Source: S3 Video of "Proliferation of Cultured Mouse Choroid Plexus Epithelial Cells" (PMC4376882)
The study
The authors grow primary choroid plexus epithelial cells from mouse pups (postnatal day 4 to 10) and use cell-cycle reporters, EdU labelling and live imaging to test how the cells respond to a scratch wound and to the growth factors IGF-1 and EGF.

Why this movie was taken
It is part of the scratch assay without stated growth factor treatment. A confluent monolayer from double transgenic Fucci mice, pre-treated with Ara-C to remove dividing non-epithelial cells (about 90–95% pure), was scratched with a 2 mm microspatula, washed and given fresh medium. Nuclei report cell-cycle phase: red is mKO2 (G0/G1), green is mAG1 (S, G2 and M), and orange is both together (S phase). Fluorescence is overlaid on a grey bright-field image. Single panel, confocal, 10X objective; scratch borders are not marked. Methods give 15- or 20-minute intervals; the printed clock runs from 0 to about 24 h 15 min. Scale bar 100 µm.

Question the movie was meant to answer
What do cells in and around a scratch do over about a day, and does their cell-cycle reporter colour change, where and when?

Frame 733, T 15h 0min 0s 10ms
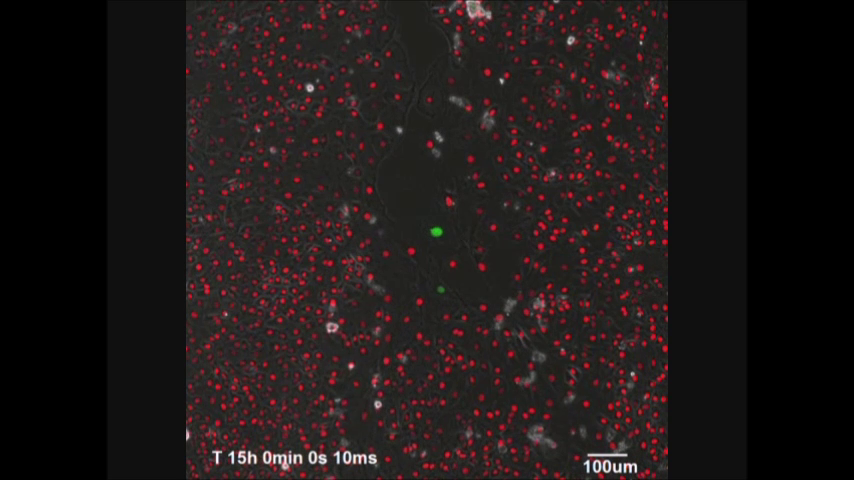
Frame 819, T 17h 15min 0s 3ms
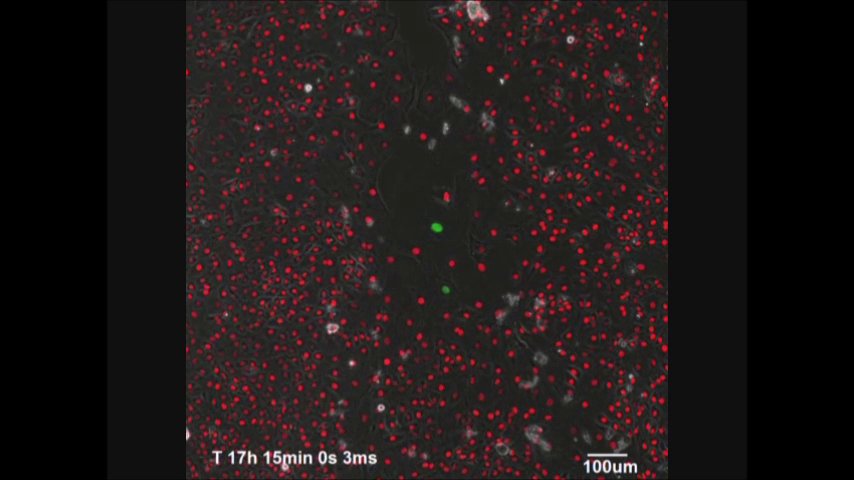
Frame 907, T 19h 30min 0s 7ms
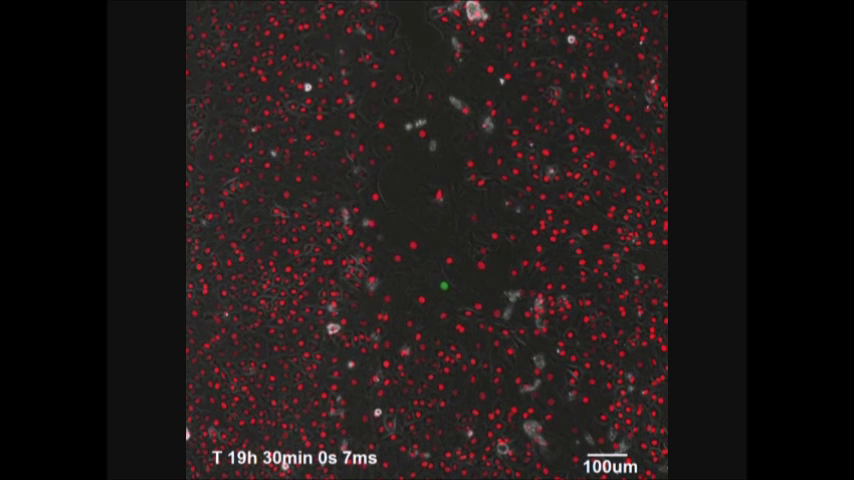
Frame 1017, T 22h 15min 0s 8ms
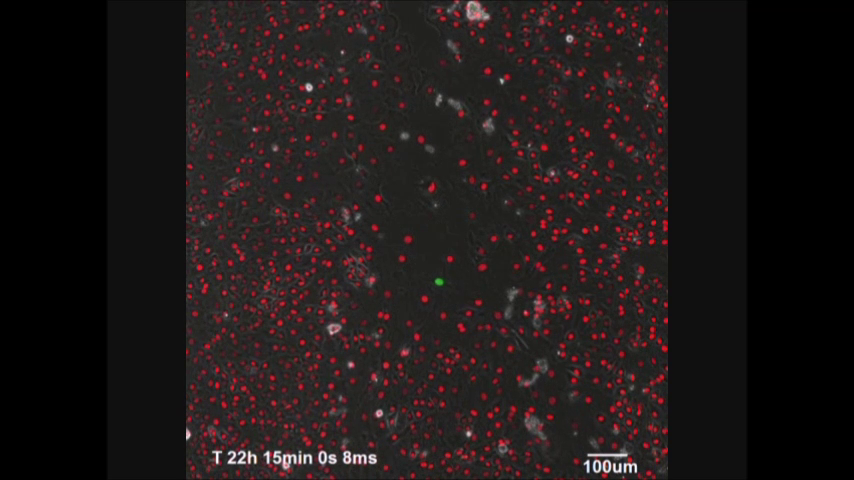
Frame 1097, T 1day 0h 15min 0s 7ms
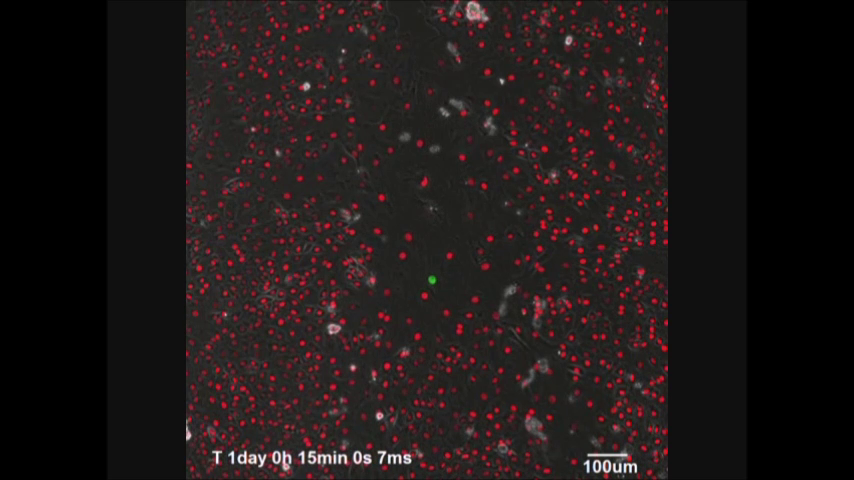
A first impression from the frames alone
The S/G2 leader loses its geminin reporter over about two hours, keeps one nucleus, then regains the Cdt1 reporter. Seen: mAG1 falls from about 17 h and is gone by 19 h 30 min, with no rounding, dispersal or daughter pair. According to the notes, one dim mKO2 nucleus appears at the site from about 20 h 45 min and strengthens. Known: APC/C-Cdh1 activation in damaged or stalled G2 can cause exit without mitosis. Inference: this migrating epithelial cell may have become a 4N G1-like cell, so wound closure and endoreplication or senescence could be linked in choroid plexus. The main weakness is identity, because for about an hour neither reporter marks the nucleus.

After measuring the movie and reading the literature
Gap-crossing cell exits G2 without visible division
One large cell crossing a scratch in a choroid plexus culture slowly lost its S/G2 marker inside a compact nucleus and regained its G1 marker with no visible division, although the paper's figure legend says it divided.

First, what is missing: this rests on 1 cell, and no DNA, envelope, damage or Cldn1 marker exists for it. No independent repeat was found in the two other scratch movies analysed (0 of 2).

The cell leading into the scratch behaves largely as the first reader described. Its S/G2 reporter is steady for about ten hours, declines from about 17 h and is undetectable in S3 by about 19 h. The signal stays in one compact nucleus. Across 51 distinct views there is no expansion of the green area and no rounding halo. Another green nucleus brightens meanwhile, so bleaching is not the cause.

The reader's weak point was the dark hour. The twin movie S2, the same field without bright field, partly repairs it. Red emerges at about 20.7 h, 6-9 px from the last green, and climbs to the end; no other red nucleus is seen to arrive. The red patch is about as large as the green nucleus and about three times the field median. The nucleus was already large beforehand, so size alone does not show a ploidy change.

A control lies in the same field. Of two green-only nuclei that lost the reporter, the other divides: green fills a rounded cell for about a quarter to half an hour and vanishes, and the same measurement detects it. Slow loss without dispersal is the pattern of mitotic bypass: over 4 h against within 30 min in RPE1 cells, and green to red without envelope breakdown in drug-treated mouse NMuMG cells.

The paper uses this very cell in Fig 2A and says that by 24 h the nuclei had divided into paired red nuclei. Its own panel shows one dim elongated patch; only the white-arrow cell has a convincing pair. S1 Fig B shows large green nuclei, one lobed, in Cldn1-outlined cells after a scratch. That makes an epithelial identity plausible, but the lobed one also fits failed division.

Evidence against me: the red is dim, the patch elongates with two weak maxima in the last frames, and the video does not resolve even the known pair. I put exit without normal division at about 70%. Cdh1 activation, 4N content, senescence, a second S phase, damage and any role in wound closure are inferred or untested; earlier Ara-C is a confounder. The phenomenon is known elsewhere. What is left is one candidate in choroid plexus culture and a legend its pixels do not support.

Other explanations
1. Ordinary division, as the Fig 2 legend says, about 12%. For: elongated final red patch with two weak maxima and a weak lower lobe in the figure; even the known daughter pair is not resolved in S2. Against: no rounding or dispersal; slow fade; patch equals parent in area.
2. Failed mitosis or cytokinesis, or a lobed or binucleate result in the dark gap, about 10%. For: no marker for about 1 h; S1 Fig B shows one large, lobed, green-positive nucleus in a Cldn1-outlined cell at 48 h. Against: geminin already gone; no halo in the gap.
3. Another red cell moved in, about 4%. Against: red rises from nothing, neighbours separate. Against us: a 6-9 px offset and 1 h without a label.
4. Bleaching, focus or death, about 4%. Against: other green cell brightens; nucleus later moves and gains mKO2.
5. Reversal of reporters as in the orange cell, whose green fell 112 to 17 while red stayed 166-193. Not the same: the leader had little red for many hours.

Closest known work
Nearest, PMC3277280 (passages read): mouse NMuMG epithelial cells with Fucci2 go yellowish green to red without division, envelope breakdown or condensation and become large tetraploid red nuclei. Same sequence; differs in being drug-induced, a cell line, DNA measured.
PMC12316910 (passages read): RPE1 FUCCI, mitosis bypass after G2 damage, slow geminin loss (over 4 h) then Cdt1. Same order; differs in damage or Nutlin-3A, no wound, slower than here.
Abstract only: PMC5890293 (injured kidney tubule endocycle, FUCCI2aR mice); PMC6703715, PMC7860123 (wound-induced polyploidy in fly epithelium); PMC5418196 (Cdh1-dependent G2 exit).
PMC4376882 (source, opened): same cell, read as division.
Left as new: one candidate in primary choroid plexus culture after a scratch, without drug during imaging, and a figure legend that its pixels do not support. One search on choroid plexus polyploidy found nothing matching.

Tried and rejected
First crop was on the wrong green cell; it became the bleaching control. S3 alone hardly shows the red return; stretched S2 does. Counting peaks does not settle one versus two nuclei: the known daughter pair gives one peak. The bright-field ring index carries fluorescence bleed while the leader is green (27 falling to about 6), so it is a clean test mainly from about frame 860 onward; the green area covers the earlier frames. The orange cell was tested as a second case and rejected. The S5 faint-loss track was checked and is the scale bar. My earlier wording of a constant orientation and a 3-8 px offset was too strong and is corrected.

